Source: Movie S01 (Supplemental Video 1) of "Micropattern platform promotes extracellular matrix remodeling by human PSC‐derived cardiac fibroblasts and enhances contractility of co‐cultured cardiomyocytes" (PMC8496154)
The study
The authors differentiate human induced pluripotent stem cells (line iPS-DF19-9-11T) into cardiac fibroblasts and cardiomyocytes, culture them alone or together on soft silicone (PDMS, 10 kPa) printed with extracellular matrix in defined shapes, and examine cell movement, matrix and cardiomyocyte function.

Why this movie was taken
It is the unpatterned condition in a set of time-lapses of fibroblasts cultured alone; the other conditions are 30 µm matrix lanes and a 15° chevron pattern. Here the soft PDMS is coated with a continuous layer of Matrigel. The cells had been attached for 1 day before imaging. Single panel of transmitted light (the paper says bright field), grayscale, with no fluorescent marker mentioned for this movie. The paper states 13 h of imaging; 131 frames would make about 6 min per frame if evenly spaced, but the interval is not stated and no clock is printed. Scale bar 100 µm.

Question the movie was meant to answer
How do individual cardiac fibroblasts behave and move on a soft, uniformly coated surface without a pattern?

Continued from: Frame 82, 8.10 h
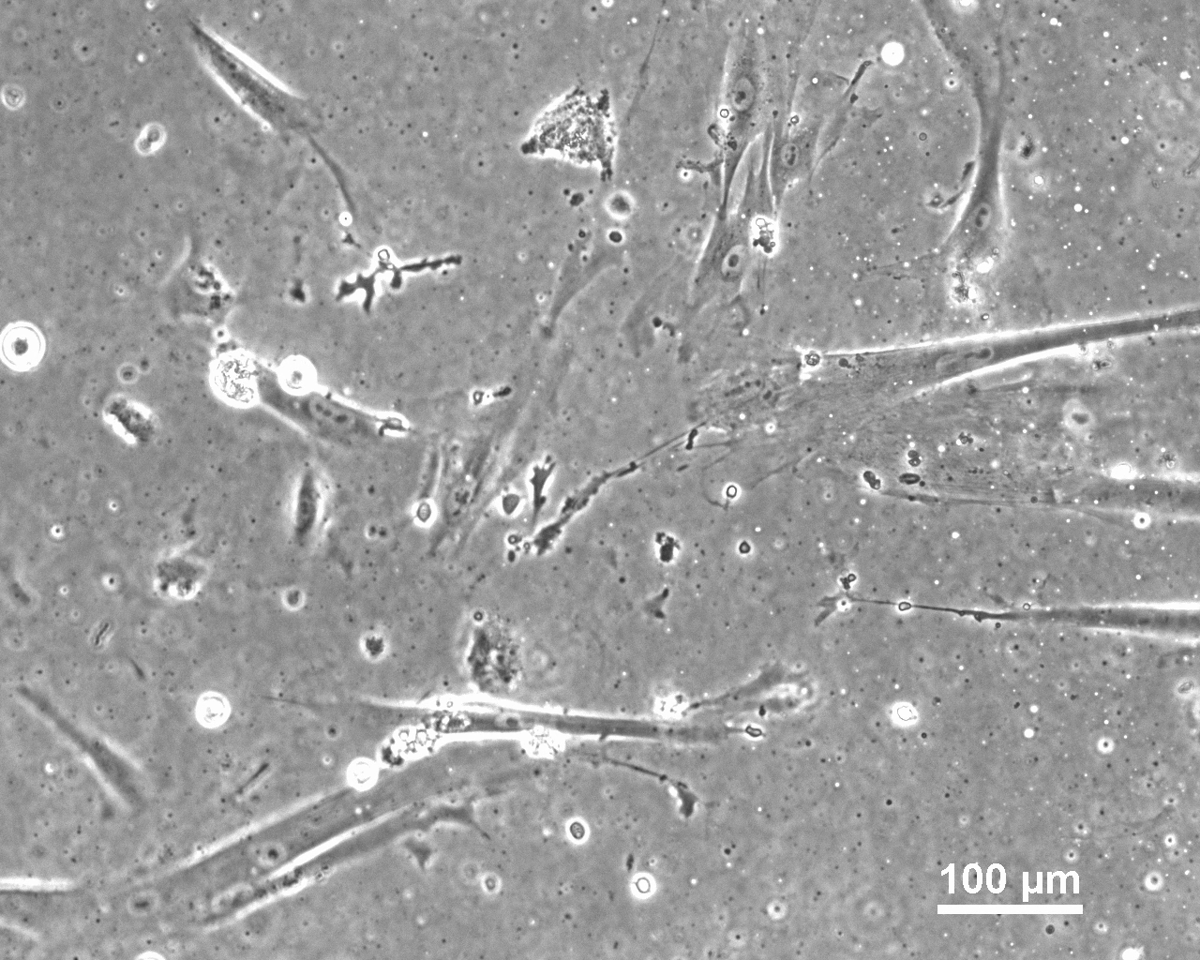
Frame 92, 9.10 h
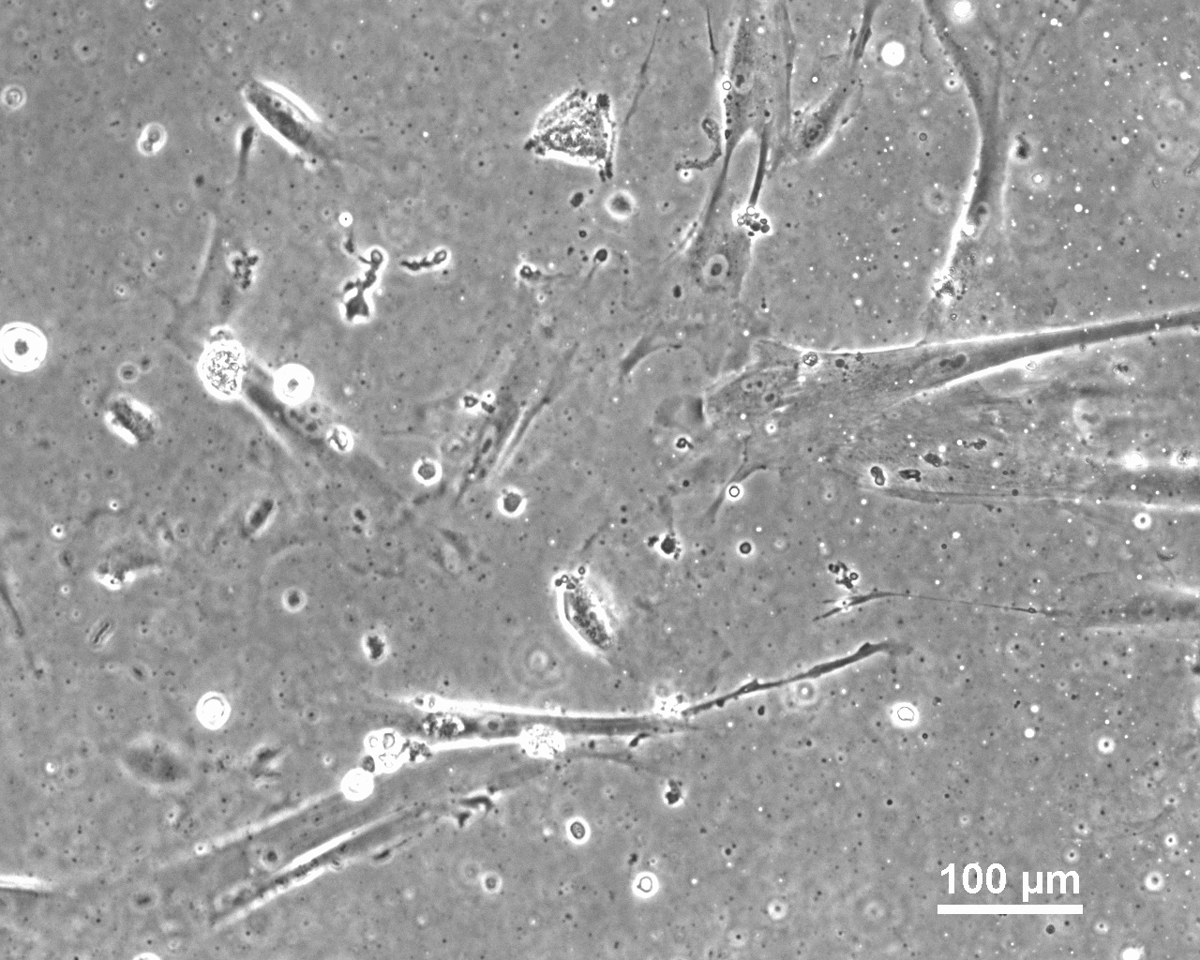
The fibroblasts are exchanging fronts for tails again, and two now show opposite outcomes. The horizontal cell has freed its left end: the thin thread still stretched there at 8.1 h was gone by about 8.5 h, a loss of roughly 60 µm, while the ruffled fan at its other end narrowed into a taut process reaching about 65 µm farther. A front that keeps its grip while rear adhesions fail would do this, yet the cell's nucleus barely moved.

In the centre, the beaded leftward arm reached toward the granular cell until about 8.8 h, thinned, and then lost most of its 150 µm length by 9.1 h, so its regrowth was only another temporary probe. The granular cell moved about 70 µm away from the horizontal cell, elongated, and now carries granules at its tip, perhaps picked up from the arm.

At upper left, the body abandoned its process toward the isolated strand, compacted, shifted some 40 µm and extended from its other end. The strand has split into two pieces, which favours a deteriorating fragment over a separate cell.

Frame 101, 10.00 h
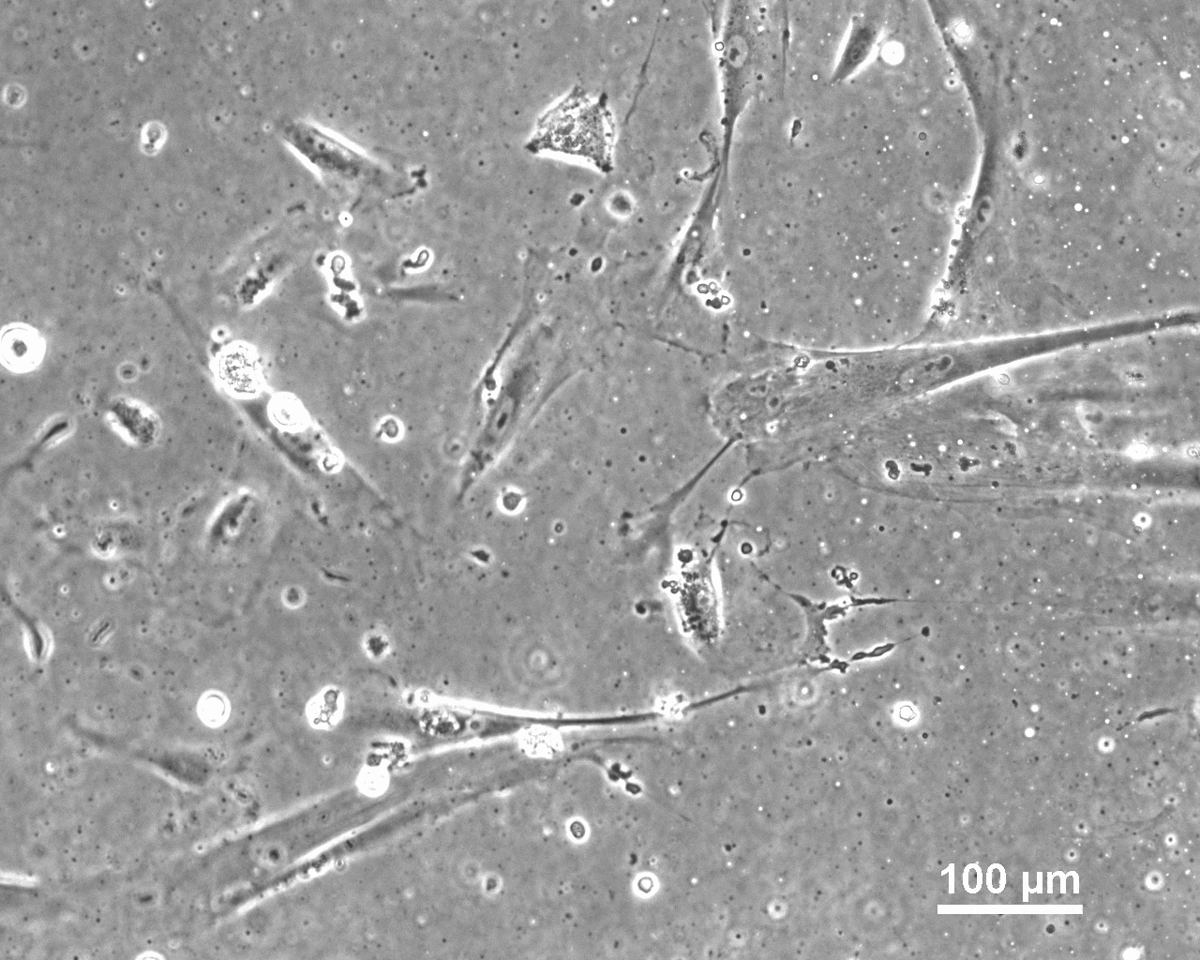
The fibroblasts keep converting brief spreading into thin cords, but compact cells are now travelling furthest. The granular cell has crept some 75 µm farther from its 9.1 h site at a fairly steady pace, unlike the jumps seen during tail release. Dark flecks ahead of it, which resolve into a branched margin by 10.0 h, may mark its thin lamella, although they overlap the horizontal cell's tip.

That tip contradicts my 9.1 h reading of a front keeping its grip: it thinned and beaded while the body stayed put. In the centre, the broad-ended cell sent out a sheet that tightened into a roughly 90 µm process with a flared end.

At upper left, the body reached out by 9.6 h, then drew the process in and advanced about 45 µm. Near the sphere-bearing cell, a lamella condensed by 9.4 h and its thread then vanished, leaving a dark triangular piece, probably another severed fragment. The small upper-right spindle lost its tail and moved about 55 µm away.

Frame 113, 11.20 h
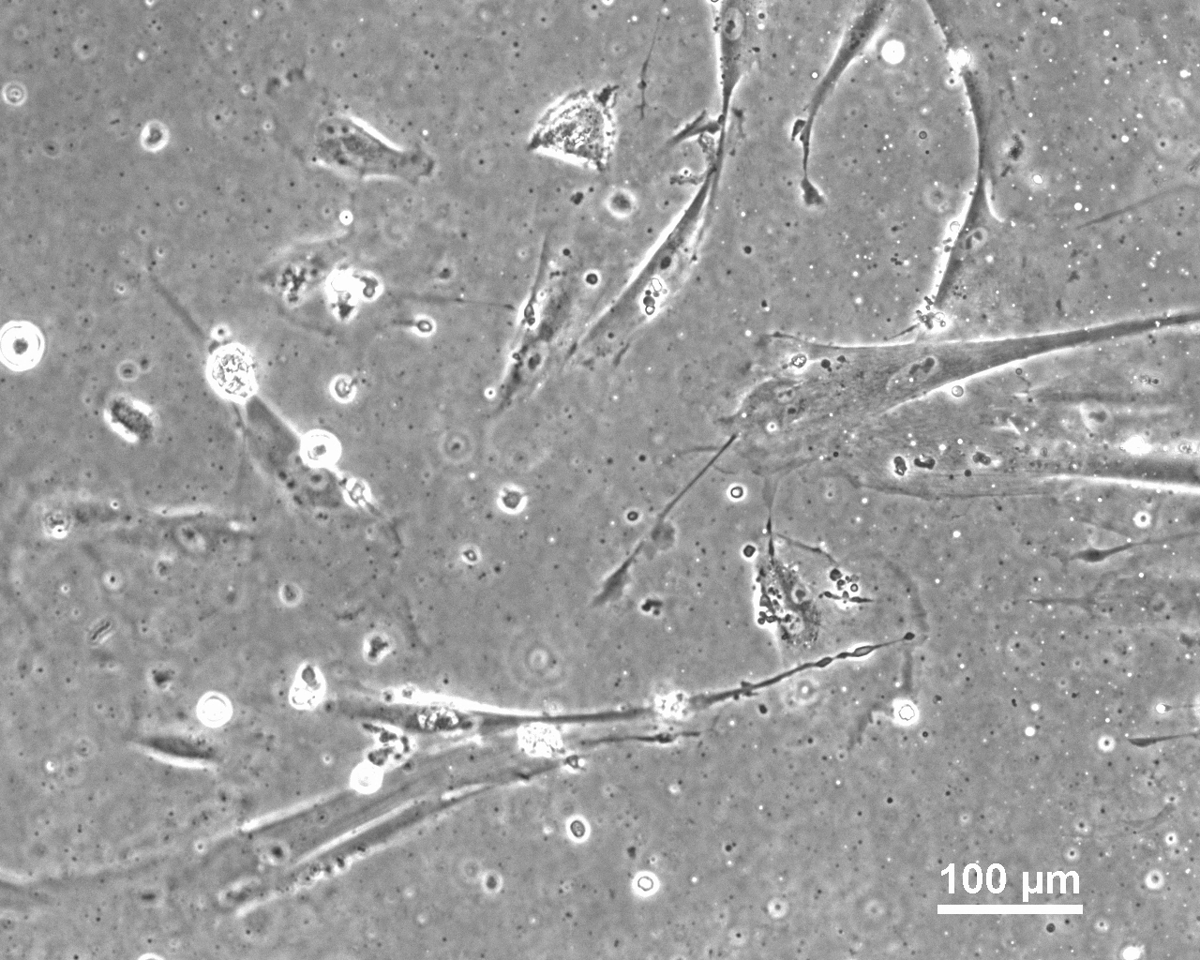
The fibroblasts are again pulling up rears while new fronts test other directions. The forked cell kept its lower tail until 10.6 h, then lost about 70 µm of it by 10.8 h as its nucleus jumped some 25 µm away from the horizontal cell. That continues its earlier course and fits adhesions failing together under tension. A process from the upper spindle's lower end has thickened and slid alongside it, though its swelling could be a second cell.

In the centre, the flared process reached about 55 µm farther, but its neck thinned to a thread and its fan narrowed by 11.0 h. The granular cell moved about 60 µm in bursts, fanning out, compacting by 10.4 h, then respreading. The small upper-right spindle grew a new process of roughly 80 µm.

At left, compact cells flattened until a nucleus showed. Beyond the sphere-bearing cell, dark pieces appear and vanish along a faint edge, so the triangular piece I called severed may instead have been a ruffle on a connected sheet.

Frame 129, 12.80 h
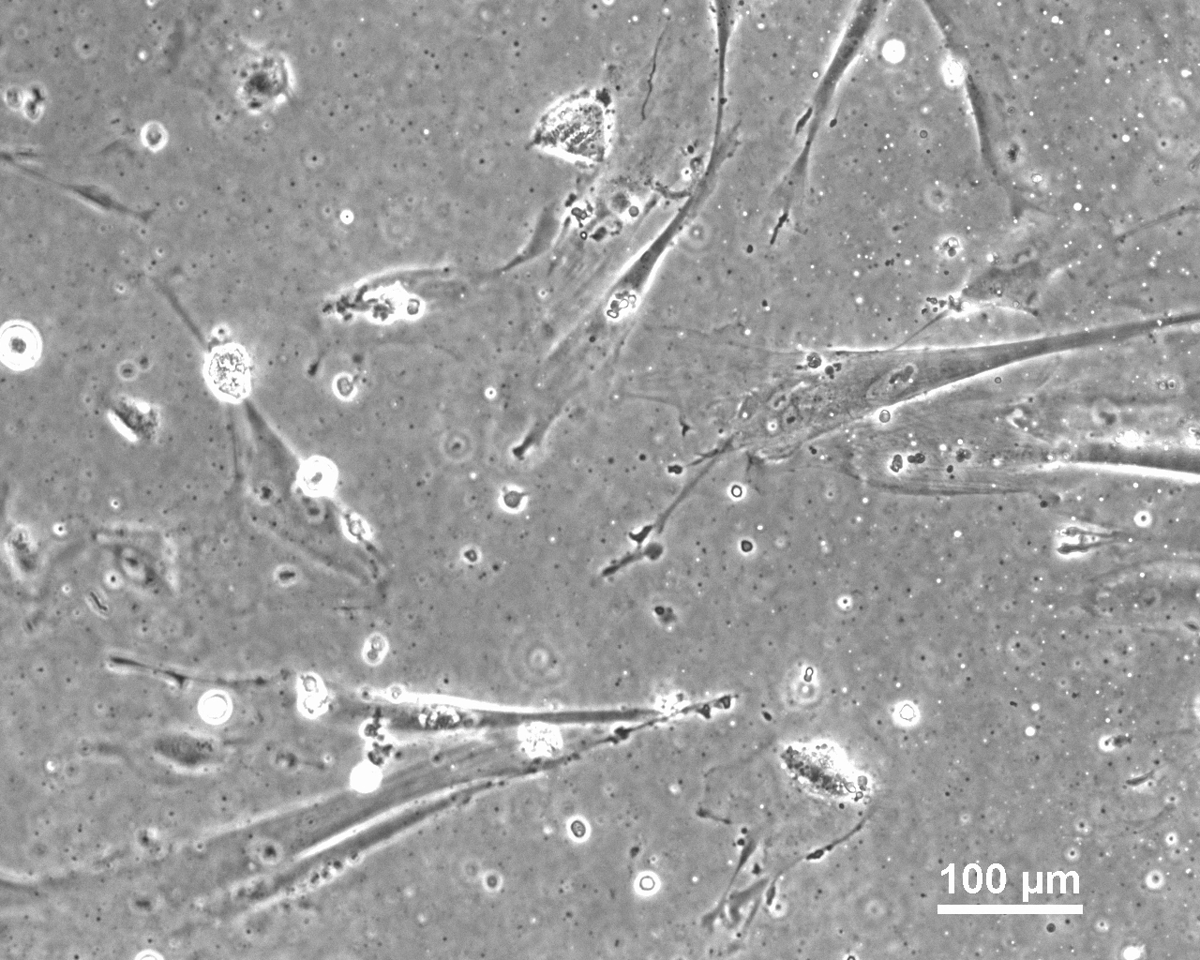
The fibroblasts end much as they began, each steering itself. The granular cell has travelled about 120 µm fairly steadily, passing across the horizontal cell's beaded tip with no visible lasting attachment. Dark flecks kept appearing tens of micrometres ahead of it and moved on with it, which strengthens my 10.0 h guess that they marked its own thin lamella and not that tip. The tip held until about 12.0 h, then lost roughly 120 µm by 12.3 h. Weak adhesion and tension explain this, though disturbance by the passing cell could have contributed. A thin process now extends from the horizontal cell's opposite end, although its origin is partly hidden.

The forked cell released about 50 µm of rear between 11.5 and 11.7 h, and its body jumped some 30 µm farther along the upper spindle, whose own front grew the other way. It has kept one general heading since about 5 h and covered nearly 300 µm, if I have followed the same cell through the crowded stretch near 8–9 h; contact with that neighbour may help to guide it.

The upper-left cell shifted some 85 µm back the way it had come, despite a long probe at 12.5 h collapsing by 12.8 h. The curved spindle's lower end pulled away, leaving a triangular body, probably the second cell I suspected or a fragment.

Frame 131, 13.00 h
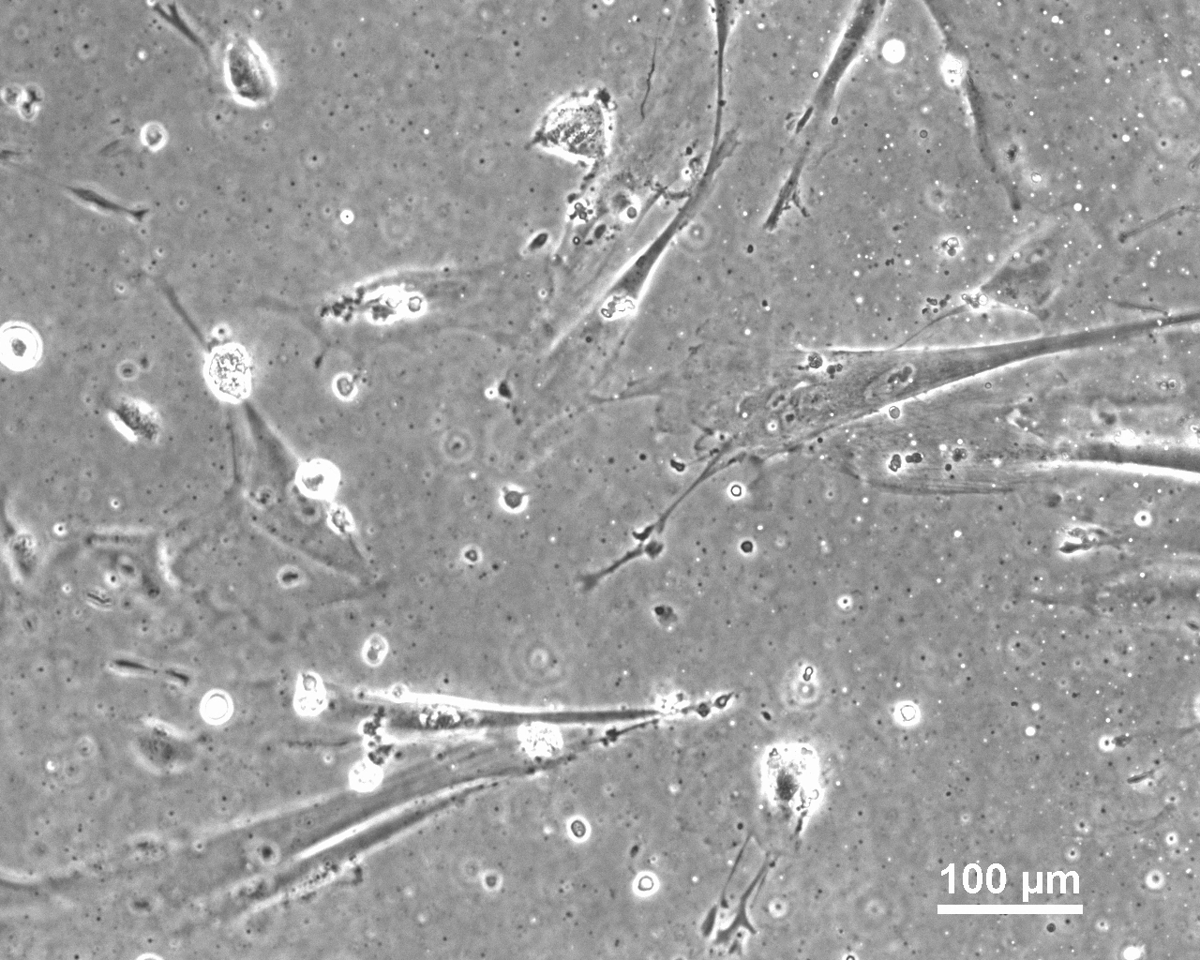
The fibroblasts finish the recording still folding thin lamellae into cords and spreading them again, with no shared direction. The compact cell beyond the horizontal cell's tip, probably the granular traveller, drew itself taller and brighter and shifted about 25 µm. Its wide, flecked margin gathered within about 12 min into two or three strands converging on a forked tip that stayed in place. Anchored tips with a collapsing sheet between them would fit actomyosin bundling. The upper-left cell compacted too, with a two-pronged process now visible beside it.

The reverse also occurs: near the central spindle, a dark process end gave way to a pale veil by 12.9 h, suggesting that ruffles can unfold.

The thin process from the horizontal cell's opposite end lost its visible neck by 13.0 h, leaving a segment of about 50 µm, so severing or a hidden tether is possible. Meanwhile, the beaded central tip gained only about 15 µm. On this uniform coating, each cell's direction seems set by which adhesions hold, though contact and matrix left by neighbours may contribute.

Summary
These iPSC-derived cardiac fibroblasts crawl by pushing out thin lamellae, gripping the coating and pulling in their rears. Actin, integrins and myosin II probably drive this but are not labelled. At first (0–0.2 h) margins ruffled and withdrew while bodies held still; by 1.0 h some bodies had moved 25–50 µm. One cell at the far left rounded by 0.9 h, divided at 2.0–2.4 h, and its daughters respread and were separate, independent cells by 4.2 h. From 2.1 to 2.8 h, tails that had held released in jumps, up to about 165 µm within roughly 6 min, as expected if strained adhesions fail together. Later, lamellae repeatedly spread, folded into beaded cords and collapsed. Processes of 100–150 µm formed and were lost in the centre (4.4–9.1 h), and the horizontal cell's tip lost about 120 µm near 12.0–12.3 h. Two cells made lasting progress: the granular cell, about 280 µm net from 7.2 to 13.0 h, and the forked cell, nearly 300 µm from about 5 h. The horizontal cell and its long neighbour largely kept their places. Times assume even 6 min spacing.

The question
The movie answers this partly. On uniform soft Matrigel, the fibroblasts polarise individually but adopt no common direction. Moving edges had almost no preferred orientation over the recording (order 0.04 on a scale of 0 to 1, against 0.53 and 0.20 in two companion movies whose conditions I could not confirm). Cells extend and abandon fronts, reverse (the forked cell by 3.0 h, the upper-left cell after 11.2 h, and one daughter, which went about 100 µm out by 6.3 h and some 80 µm back by 9.1 h) and recoil when tails release. Yet lack of a pattern does not forbid persistence: the forked cell later held one general heading at roughly 40 µm per hour, perhaps helped by a neighbour. Protrusion often outruns displacement; the horizontal cell lost its long tip by 13.0 h with its nucleus within about 30 µm of the same place throughout. With few cells, crowded tracks and no stiffness comparison, the movie cannot give typical speed or persistence, or show that softness or lack of pattern causes this behaviour.

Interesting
1. Tails release in jumps (2.1, 2.3, 2.8 and about 10.7 h), suggesting collective adhesion failure under tension. The daughters' last broad link gave way similarly near 3.4 h. I am confident of the jumps, less so of the mechanism. Test with paxillin imaging, traction force microscopy and low-dose blebbistatin, at sub-minute intervals.

2. Processes may sever, leaving fragments. The upper-left strand lay detached by about 4.8 h, a regrown process parted beside it at 6.0 h leaving a second piece, and the strand was in two pieces by 9.1 h. Confidence is moderate, since a thin tether or a small cell could look alike. Membrane and nuclear labels would decide; photobleaching a cytoplasmic GFP would test continuity.

3. Motility differs strikingly between cells. The granular cell beside the upper spindle changed shape yet stayed put for 13 h, while others travelled hundreds of micrometres. One cell divided and the long upper spindle showed two nuclei, so cell-cycle state may contribute, as may differentiation, adhesion or health. I am confident of the difference, not its cause. Track many cells, then stain the same ones for TCF21, αSMA, vinculin, Ki67 and viability markers.

